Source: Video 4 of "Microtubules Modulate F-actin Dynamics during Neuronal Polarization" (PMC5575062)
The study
The authors use cultured rat hippocampal neurons and mouse cortical neurons to test how microtubules and F-actin relate to each other while a neuron becomes polarised, and what Drebrin, a protein that binds F-actin and the microtubule plus-end protein EB3, does in this.

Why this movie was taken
It is the long-term recording of one cultured rat hippocampal neuron, transfected before plating and filmed from stage 2 (several neurites, no axon yet). No drug or knockdown is used. The cell expresses Lifeact-RFP (F-actin) and overexpresses Drebrin-YFP (Drebrin); from the fluorophores, red should be F-actin, green Drebrin and yellow overlap. Single panel, epifluorescence, 60x objective, one image every 5 min for 12 h; no clock or scale bar is visible in the frames supplied. The movie ends with a greyscale image labelled Tau-1: after filming, the cell was fixed and stained for this axonal marker, so that image is not a live time point.

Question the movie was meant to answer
Where is Drebrin in the cell over time, and how does its location relate to how each neurite behaves?

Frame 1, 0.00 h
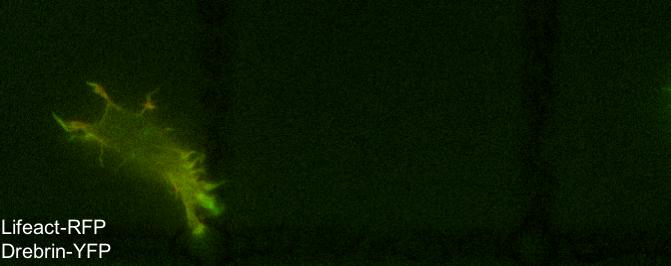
This hippocampal neuron is still choosing which of several short neurites will become its axon. At stage 2, neurites normally extend and retract repeatedly. At each tip, F-actin forms the filopodia and lamellipodia of the growth cone, and actin turnover there helps determine whether microtubules can advance and support lasting growth. Drebrin binds the sides of actin filaments and also EB3 on growing microtubule ends, so it could guide microtubules into particular filopodia. Microtubules are unlabelled here, so the movie tests only whether Drebrin enrichment precedes, accompanies or follows a neurite's growth.

The cell has not yet committed: an elongated body carries several short processes at both poles, none clearly dominant. Drebrin and Lifeact overlap across much of the cell, as expected for an actin-binding protein, but their balance differs between protrusions. One stubby protrusion, on the pole fringed with filopodia, is strongly Drebrin-rich, and a thin tip at the opposite pole is too. Two small tips near that second one are richer in Lifeact. Drebrin is therefore already uneven before any axon is visible, though overexpression may exaggerate this, and movement between the two exposures could mimic separation in fast filopodia. One frame cannot show which protrusion will last.

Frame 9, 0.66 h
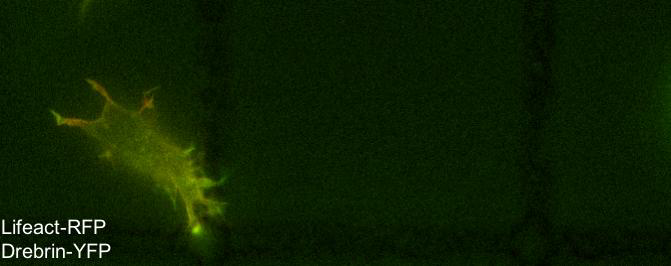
The neuron remains uncommitted: it is remodelling actin at one pole without net growth of any neurite. The stubby Drebrin-rich protrusion there behaves like a ruffling lamellipodium rather than a young neurite. It fans out within the first five minutes, shrinks, partly re-forms, and by now has given way to thinner filopodia. Such turnover within minutes fits repeated actin assembly and disassembly, with Drebrin probably binding and leaving along with the filaments. Drebrin enrichment here therefore accompanies brief protrusion without yet leading to lasting extension.

Drebrin holds its place better at the narrow tip of the same pole, where a compact bright spot persists although the tip hardly advances. Its blurred halo suggests a thick or raised tip, so local thickness may add to the brightness. At the opposite pole, three short neurites keep roughly their lengths: two remain relatively Lifeact-rich, while the third keeps Drebrin at its distal end beyond a Lifeact-rich shaft. Stable Drebrin enrichment thus occurs at more than one tip and does not yet single out an axon.

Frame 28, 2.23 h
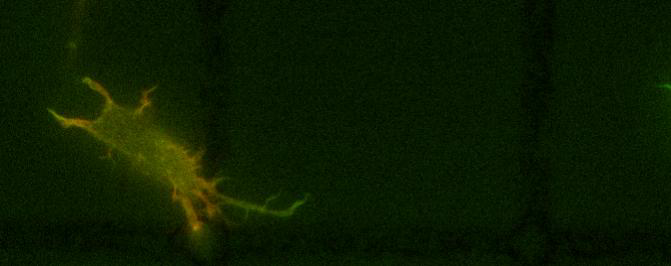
The neuron now breaks from short-lived protrusion into real outgrowth: a new neurite bursts from the filopodia-rich pole within about five minutes. At 1.82 h a broad, Drebrin-rich lamellipodium flares from the pole where almost nothing protruded at 1.74 h; by 1.90 h it has gone, and a long thin process runs out through the same place with a Drebrin-rich tip. A separate thin process nearer the bright narrow tip, already present at 1.74 h, stays short, so it is not the neurite's origin. Actin probably pushes out the sheet first, which then narrows around a core that could contain microtubules; the process holds its length, though microtubules are unlabelled. After 1.99 h it advances little while its tip bends and side filopodia persist.

Here Drebrin enrichment slightly precedes extension. In the flare, Drebrin relative to Lifeact is nearly twice that of the cell body, and the excess then sits in the neurite's distal shaft and tip while the base stays Lifeact-richer. Five-minute sampling cannot show whether the enrichment causes the growth, and soluble Drebrin filling an actin-poor process could add to it.

Other Drebrin-rich ruffles along the cell body flare and vanish without making a neurite. The narrow tip's Drebrin spot brightens at 0.91 h, then later fades without extension, so a flare is not enough. The opposite neurites barely change length. Axon identity remains open.

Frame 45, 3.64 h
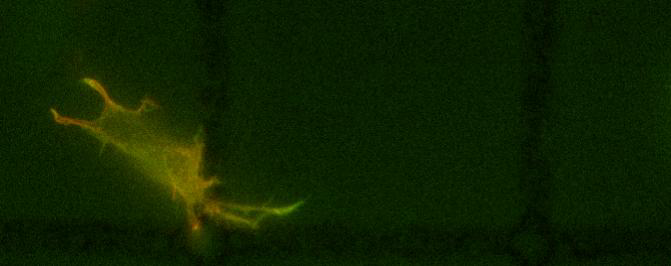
The new neurite keeps probing but gains no net length, so it is not yet committed to axonal growth. Its tip surges to its farthest reach at 3.39 h, then retracts to about its 2.23 h position by 3.64 h. This reversal weakens my earlier inference that microtubules had secured lasting extension: they may support the shaft while the outermost segment remains labile.

A second process grows beside it from the same pole by 2.73 h. By 2.98 h it reaches or overlaps the first neurite's distal part; a broad Drebrin-rich patch then lies between them at 3.14 h, possibly a small lamellipodial web, before the two separate.

Drebrin withdraws from the first neurite's proximal shaft, which becomes Lifeact-richer, but remains distally. It is enriched before the surge, during it and after retraction, so it marks an active distal zone rather than growth direction. Drebrin-rich ruffles on the cell body still come and go, and the opposite neurites barely change length.

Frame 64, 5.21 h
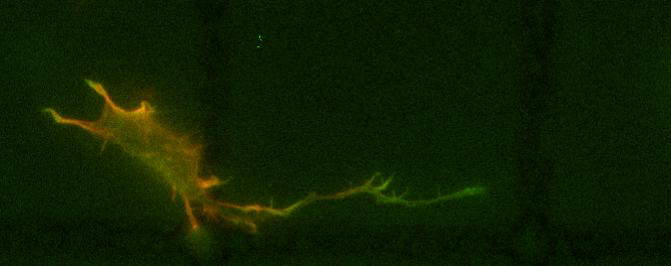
The neuron now shifts from probing to sustained growth: the neurite that retracted at 3.64 h lengthens about two-and-a-half-fold, while the opposite neurites barely change. This makes it the leading axon candidate and partly restores my earlier inference of microtubule support, though microtubules remain unlabelled.

Extension is fastest until 4.14 h, then runs at about half that rate as the growth cone broadens and bends by 4.47 h. A thinner segment next grows out, leaving filopodia or small branches at the former growth cone site. The tip forks at 4.97 h and is single again by 5.21 h, suggesting that competing protrusions are tested and one is kept.

Drebrin was already enriched distally before this growth, and its enriched zone advances with the tip as the older shaft becomes Lifeact-richer. The whole cell is losing Drebrin signal relative to Lifeact, probably through bleaching, but the older shaft shifts further than the cell body does, so part of the redistribution is real; soluble Drebrin could still add to the distal signal. A short protrusion near the neurite's base also gains a Drebrin-rich tip at 3.89–4.30 h and flares again at 4.80 h, yet never extends for long, so enrichment alone does not ensure growth.

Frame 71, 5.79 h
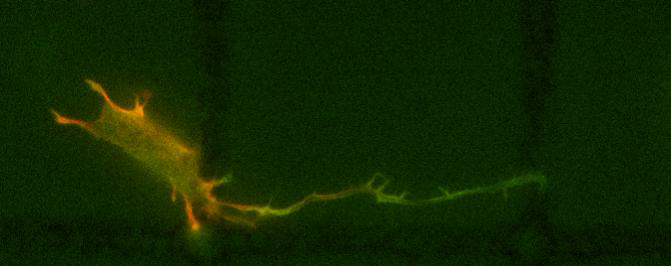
The leading neurite keeps extending without a net retreat, lengthening by roughly a fifth, which strengthens its position as axon candidate. Growth is fastest until 5.38 h, while the growth cone spreads into a broad, fringed Drebrin-rich zone. It then slows, and by 5.71–5.79 h the cone has narrowed into a thin, bent tip. Probably the cone first explores with actin protrusions, then its rear consolidates into shaft around microtubules, which remain unlabelled. The slowdown also begins near a dark substrate strip, so a local surface effect is possible.

Drebrin remains dominant throughout the newest segment, not only at the tip. Short side filopodia come and go there, and the older growth cone site keeps its own, so actin stays active behind the advancing tip.

Elsewhere, a ruffle on the cell body becomes Drebrin-rich at 5.38–5.46 h, then shrinks and turns Lifeact-richer. One opposite neurite loses its Drebrin-rich tip and shortens slightly. Drebrin enrichment thus appears brief at these sites but sustained in the growing neurite.

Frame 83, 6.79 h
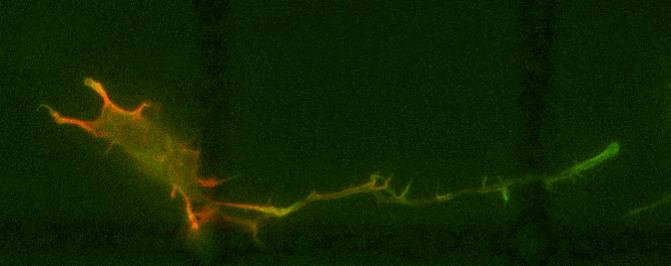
The leading neurite resumes sustained growth and turns, lengthening by roughly another fifth while its short competitors gain little. Its tip, already at the far edge of the dark strip, bends briefly and creeps forward until 5.96 h, then speeds up beyond the strip as its growth cone widens. At 6.46 h the cone flares to one side; by 6.62 h the tip has surged along that angle and narrowed, and by 6.79 h it pauses as a blunt club. This fits actin protrusions exploring a new direction before microtubules, still unlabelled, probably enter and stabilise it. The strip does not block growth, though it may have slowed it, and the shaft's dimness there may be optical.

Drebrin dominates the cone throughout, whether wide or narrow, fast or paused, so it marks the active tip rather than its speed. The preceding segment becomes dimmer and less Drebrin-dominated, except for one Drebrin-bright side filopodium at 6.79 h. The opposite neurites gain Drebrin at their tips around 5.96–6.12 h with thin filopodia, without lasting elongation. A separate process, probably from another neuron, enters near the leading tip from 5.96 h without visible contact.

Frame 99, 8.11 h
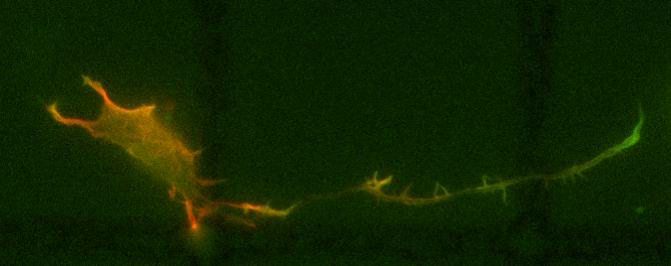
The leading neurite shifts from pausing to steering: its tip makes almost no headway until 7.45 h, then advances modestly and turns, lengthening by roughly a tenth in all. The growth cone is thin at 7.03 h, spreads into a hook by 7.45 h, arches forward at 7.70 h, and by 8.11 h sends a thin, perhaps purely filopodial, projection in the new direction. Actin probably tests headings here before unlabelled microtubules follow.

Drebrin stays dominant distally through pause and turn. At 7.03 h it also brightens the shaft before the dark strip, then brightens nearer the tip before the cone spreads. This could be a distally travelling actin wave, known in other hippocampal neurons, but the sampling is too sparse to prove transport.

The smallest opposite neurite twice forms a Drebrin-rich, club-like or forked tip, yet collapses to a corner of the cell body by 8.11 h, so Drebrin enrichment does not protect it. The separate process withdraws from view.

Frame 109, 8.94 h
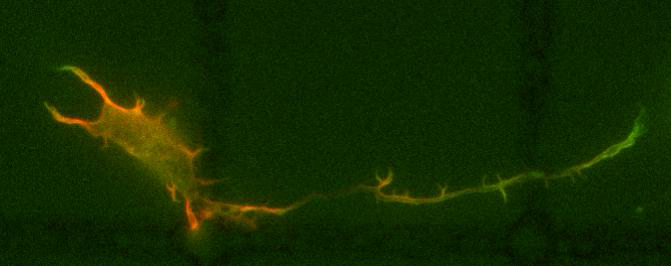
The leading neurite pauses while a rival at the opposite pole tries to grow, so the other neurites are not fully suppressed. Over about 50 min the leading growth cone repeatedly broadens and narrows without net advance. The projection seen at 8.11 h has not produced lasting growth, consistent with filopodial probing. Drebrin stays dominant there throughout the stall, again marking the distal zone rather than its speed.

In one opposite neurite, the tip briefly swells at 8.28 h and puts out a thin Drebrin-rich extension by 8.44 h. From 8.52 to 8.77 h it gains little length but thickens, and both markers brighten, Drebrin more than Lifeact. By 8.94 h it has surged and bent, to about 1.4 times its length at 8.77 h and nearly twice that at 8.11 h; Drebrin is now confined to the thin tip, beyond a Lifeact-rich shaft. Here enrichment precedes the surge by about 20 min. Local actin assembly with extra Drebrin may prepare a tip for microtubule entry, though the thicker tip could also simply hold more soluble Drebrin.

The collapsed neurite's corner flares and briefly gains a Drebrin-rich tip at 8.36 h, but does not regrow: enrichment still does not guarantee elongation.

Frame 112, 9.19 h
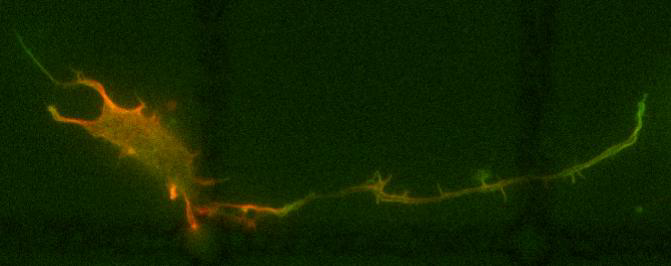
The opposite neurite turns its earlier surge into rapid, accelerating outgrowth, so the cell now has a second axon candidate. Its length roughly doubles in 15 min, most of it in the last 5. The tip first narrows and bends away at 9.02 h, then extends as a fine process, leaving filopodia at its former site. By 9.19 h it is thin, nearly straight and without a spread growth cone. This may be microtubule-driven extension along one filopodium, but it could also be a long filopodium that will collapse.

Drebrin dominates the new segment while the older shaft remains Lifeact-rich. Its build-up from 8.52 h preceded growth at this site, for longer than the single five-minute flare seen before the leading neurite emerged, although soluble Drebrin in an actin-poor process remains possible.

The leading neurite advances only slightly as its Drebrin-rich cone turns, flares at 9.10 h and narrows. By 9.10–9.19 h Drebrin also brightens its proximal shaft, possibly the start of another actin wave.

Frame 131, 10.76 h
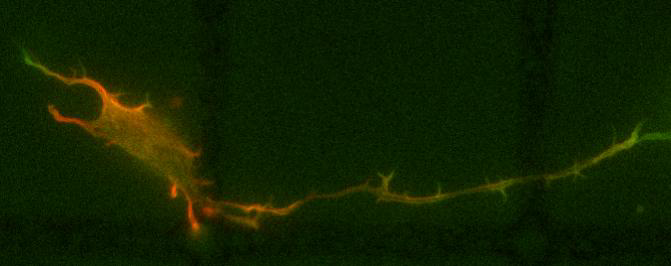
The leading neurite breaks its long stall by opening a new heading, while its rival falls back into extension and retraction. The leading tip gains almost nothing until 10.59 h, although its Drebrin-rich cone broadens at 9.68 h and sprouts side filopodia at 9.93 h. Then a Drebrin-bright zone moves stepwise along the distal shaft between 10.34 and 10.59 h; at 10.68 h a Drebrin-rich sheet flares from the side of the cone, and by 10.76 h a Drebrin-dominated process leaves from that side at an angle and exits the field. The sequence repeats how this neurite first emerged: a Drebrin-rich flare, then a process within five minutes. It is also this movie's clearest candidate for an actin wave reaching a growth cone. Other work disagrees on what such waves do: they were reported to precede growth spurts [PMC4805541], or not to boost outgrowth but to keep growth cones active [PMC5741660].

The opposite neurite's thin segment collapses by 9.43 h, regrows, shortens at 9.93 h and regrows again, so my second axon candidate was mostly a labile, probably filopodial process. By 10.76 h it is thicker, with Lifeact-rich shaft behind a Drebrin-rich tip, perhaps the start of consolidation by microtubules. Its neighbour gains Drebrin at 9.68–9.93 h, then loses it without lengthening.

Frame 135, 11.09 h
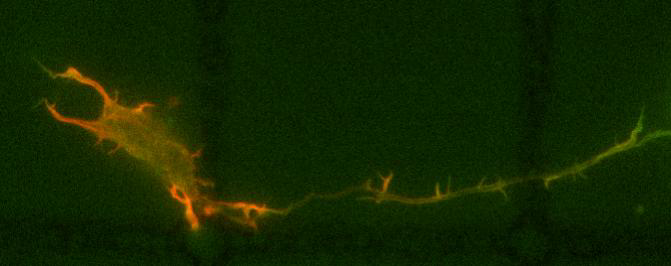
The opposite neurite loses ground again while the leading neurite keeps its new path, which widens the difference between them. The opposite neurite's Drebrin-rich tip pulls back and loses its Drebrin dominance by 10.92 h. It sends out a thin process at 11.01 h, but by 11.09 h its thicker shaft ends in a Lifeact-rich club with only fine filopodia beyond. This weakens my suggestion that microtubules were consolidating it. Its neighbour gains Drebrin at the tip at 11.01 h, then shows only a faint filopodium, without clear lengthening.

In the leading neurite, the Drebrin-dominated process still leaves the field, so its tip's progress cannot be judged. At the turn, a Drebrin-rich side protrusion lengthens and bends by 10.92 h, shortens at 11.01 h and re-extends, probably as a filopodium or tentative branch. Drebrin thus persists distally here. The proximal segment stays Lifeact-rich overall, but from 11.01 h a thickened patch close to its base brightens in both markers, a local burst of actin assembly that includes Drebrin. Near the neurite's base, a short Lifeact-rich protrusion meets or overlaps its neighbour to form a loop by 11.09 h, showing strong actin remodelling without Drebrin dominance.

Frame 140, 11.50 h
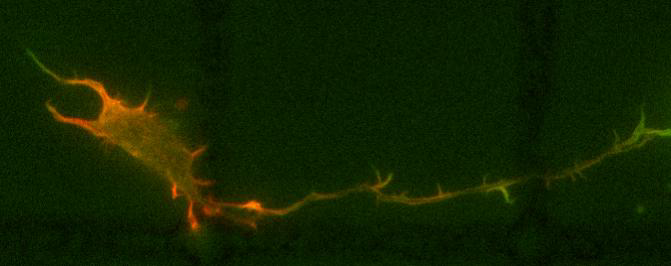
The neuron keeps one established leading neurite while the opposite neurite makes another attempt, again with Drebrin at its growing end. That neurite's Lifeact-rich club has gone by 11.17 h, leaving a thin tip. At 11.42 h Drebrin spreads back into the distal shaft and side filopodia appear; by 11.50 h a longer, straight, Drebrin-dominated process extends from it. Enrichment thus slightly precedes extension, but earlier collapses suggest this may also be a labile filopodium. Its Lifeact-rich neighbour does not lengthen.

In the leading neurite, the patch near the base that brightened at 11.01 h is still bright at 11.17 h, and by then the thin shaft farther along has already thickened and brightened, with Drebrin. A segment beyond the former growth cone site brightens at 11.34 h, the site itself flares Drebrin-rich at 11.42 h, and a side filopodium before the dark strip does so by 11.50 h. Because these sites do not light up in strict order from base to tip, a single distally moving actin wave is only one reading; separate local bursts of actin assembly fit as well. The side protrusion at the turn collapses at 11.42 h and re-forms.

The loop near the base opens by 11.17 h, so that contact or overlap was brief.

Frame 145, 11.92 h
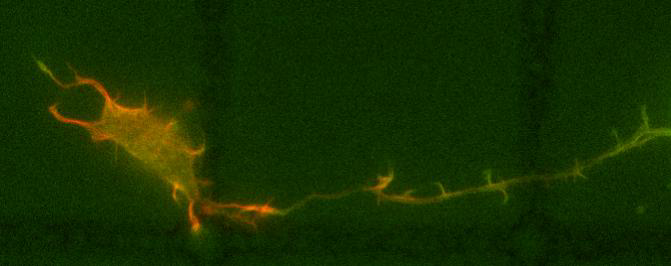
The opposite neurite fails again to consolidate, so the leading neurite stays the only sustained axon candidate as live imaging nears its end. Its Drebrin-dominated process lengthens until 11.75 h, pulls back by 11.83 h and by 11.92 h is shorter, bent and tipped with a Drebrin-rich swelling. Drebrin thus stays at this tip through growth and retraction, as expected of a labile actin-rich process that microtubules, unlabelled here, probably failed to stabilise. Its Lifeact-rich neighbour gains no length.

In the leading neurite, the proximal shaft thins again by 11.67 h, while the former growth cone site flares Drebrin-rich at 11.59–11.67 h and the shaft just beyond brightens. The site then turns Lifeact-richer as short filopodia appear farther along. This could be the later part of a distally moving actin wave, but the same site had already flared at 11.42 h and flares repeatedly in this movie, so local bursts remain equally likely. The cell body's apparent Drebrin gain at 11.92 h comes with a brighter background, so is not clearly recruitment.

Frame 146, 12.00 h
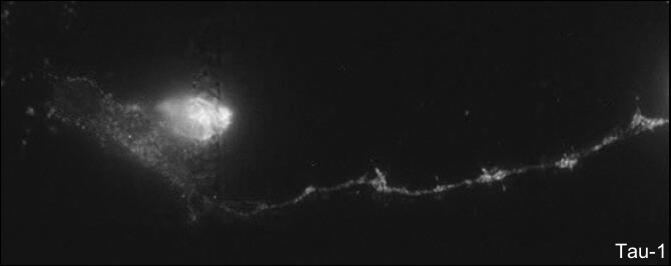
The leading neurite now has molecular support as the axon. In this fixed image, not a live time point, Tau-1 (tau dephosphorylated at its epitope, typically richest in distal axons) marks its shaft almost continuously and rises away from the cell body. Beyond the base, most of the shaft is about two to six times as bright as the opposite neurites, apart from a dip around the dark strip. The opposite neurites carry weak puncta, about as much signal as the axon's own faint base, so the one that repeatedly surged and collapsed lacks the distal enrichment rather than all Tau-1.

Tau-1 is brightest at the former growth cone site, around later side-filopodia sites and at the turn, all places of repeated actin protrusion. Along the shaft as a whole, though, its brightness does not follow Drebrin's. Because tau binds microtubules, this fits my inference of microtubule support, but does not show microtubules directly, and thicker patches could also stain more strongly. The intense, blurred mass extends beyond the cell body's edge, so is probably an overlying unlabelled cell or debris rather than this neuron's tau.

Overall, Drebrin stayed distal in the future axon through growth and pauses, but also visited neurites that failed: enrichment accompanies axon formation without being sufficient for it.

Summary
A stage-2 hippocampal neuron becomes polarised when one neurite sustains growth while the others keep cycling. Actin at the tips probes the surroundings; microtubules, unlabelled here, probably stabilise the paths that last. At 0 h several short neurites compete, and Drebrin is already uneven among them. At 1.82 h a Drebrin-rich sheet flares from one pole, and by 1.90 h a new process has replaced it. This surges and retracts by 3.64 h, then lengthens about two-and-a-half-fold by 5.21 h. It advances in bursts separated by pauses, turns at 6.46–8.11 h and stalls until 10.59 h; a second Drebrin-rich flare at 10.68 h is followed by a process that leaves the field on a new heading by 10.76 h. Its older shaft becomes Lifeact-richer, by more than the whole-cell loss of Drebrin signal. One opposite neurite surges at 8.94–9.19 h, collapses by 9.43 h, and repeats this cycle without consolidating. After fixation, Tau-1 is much stronger along most of the leading neurite beyond its base than in the opposite ones, which have only the weak punctate signal of the axon's own base. This supports the leading neurite's identity as the axon.

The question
The movie answers it partly. Drebrin's location is clear: relative to Lifeact it is about two to three times as abundant at the growing axon's end as in the cell body, through growth (5.21 h), pauses (7.03–7.45 h, 8.28–8.94 h) and turning (8.11 h), with a weaker excess late on. In other neurites it comes and goes at the tips. Its relation to behaviour is looser. Enrichment precedes the axon's emergence (1.82 h), its new heading (10.68 h) and the opposite neurite's surge (8.52–8.94 h), but also occurs without growth (0.91 h, 3.89–4.30 h) and through retraction (11.83–11.92 h). During axon growth, Drebrin at the tip did not forecast the next five minutes' advance. It therefore marks active distal zones, sustained in the axon, and seems permissive rather than sufficient. The study's two-second movie of another early stage 3 neuron shows the same distal Drebrin, so exposure lag is unlikely to create it. One overexpressing cell, soluble Drebrin, bleaching and unlabelled microtubules prevent a causal answer; after 10.76 h the axon tip is out of view.

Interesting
1. Twice in the axon, a Drebrin-rich sheet flares and a process takes its place within five minutes (1.82–1.90 h, 10.68–10.76 h). The sheet may be where microtubules first enter. Confidence is moderate for the order, low for the cause, since other flares fail. Test with EB3 imaged at seconds, with and without Drebrin.

2. Before the second flare, a Drebrin-bright zone moves along the distal shaft (10.34–10.59 h), possibly an actin wave. Confidence is low: brightening elsewhere, such as at 11.01–11.67 h, does not run in strict order, and the movie as a whole shows no outward bias, though fast waves could escape five-minute sampling. Waves are reported to precede growth spurts [PMC4805541] or not to boost outgrowth [PMC5741660]. Test with faster imaging, a volume marker and local photoactivation of actin.

3. The growth cone site of 4.47 h keeps filopodia for hours (5.21, 8.11, 11.09 h) and is bright for Tau-1. It may retain actin regulators and microtubules, becoming a candidate branch point. Persistence is certain; the branching role is a guess. Test by imaging EB3 there and following the site for days.

4. The opposite neurite surges at 8.94–9.19 h, while the axon is nearly stalled. A pause might free shared resources or weaken inhibition of rivals. Confidence is low: this is one coincidence, and the rival also cycles after axon growth resumes. Test by correlating neurite lengths across many cells and locally stalling the axon's growth cone.

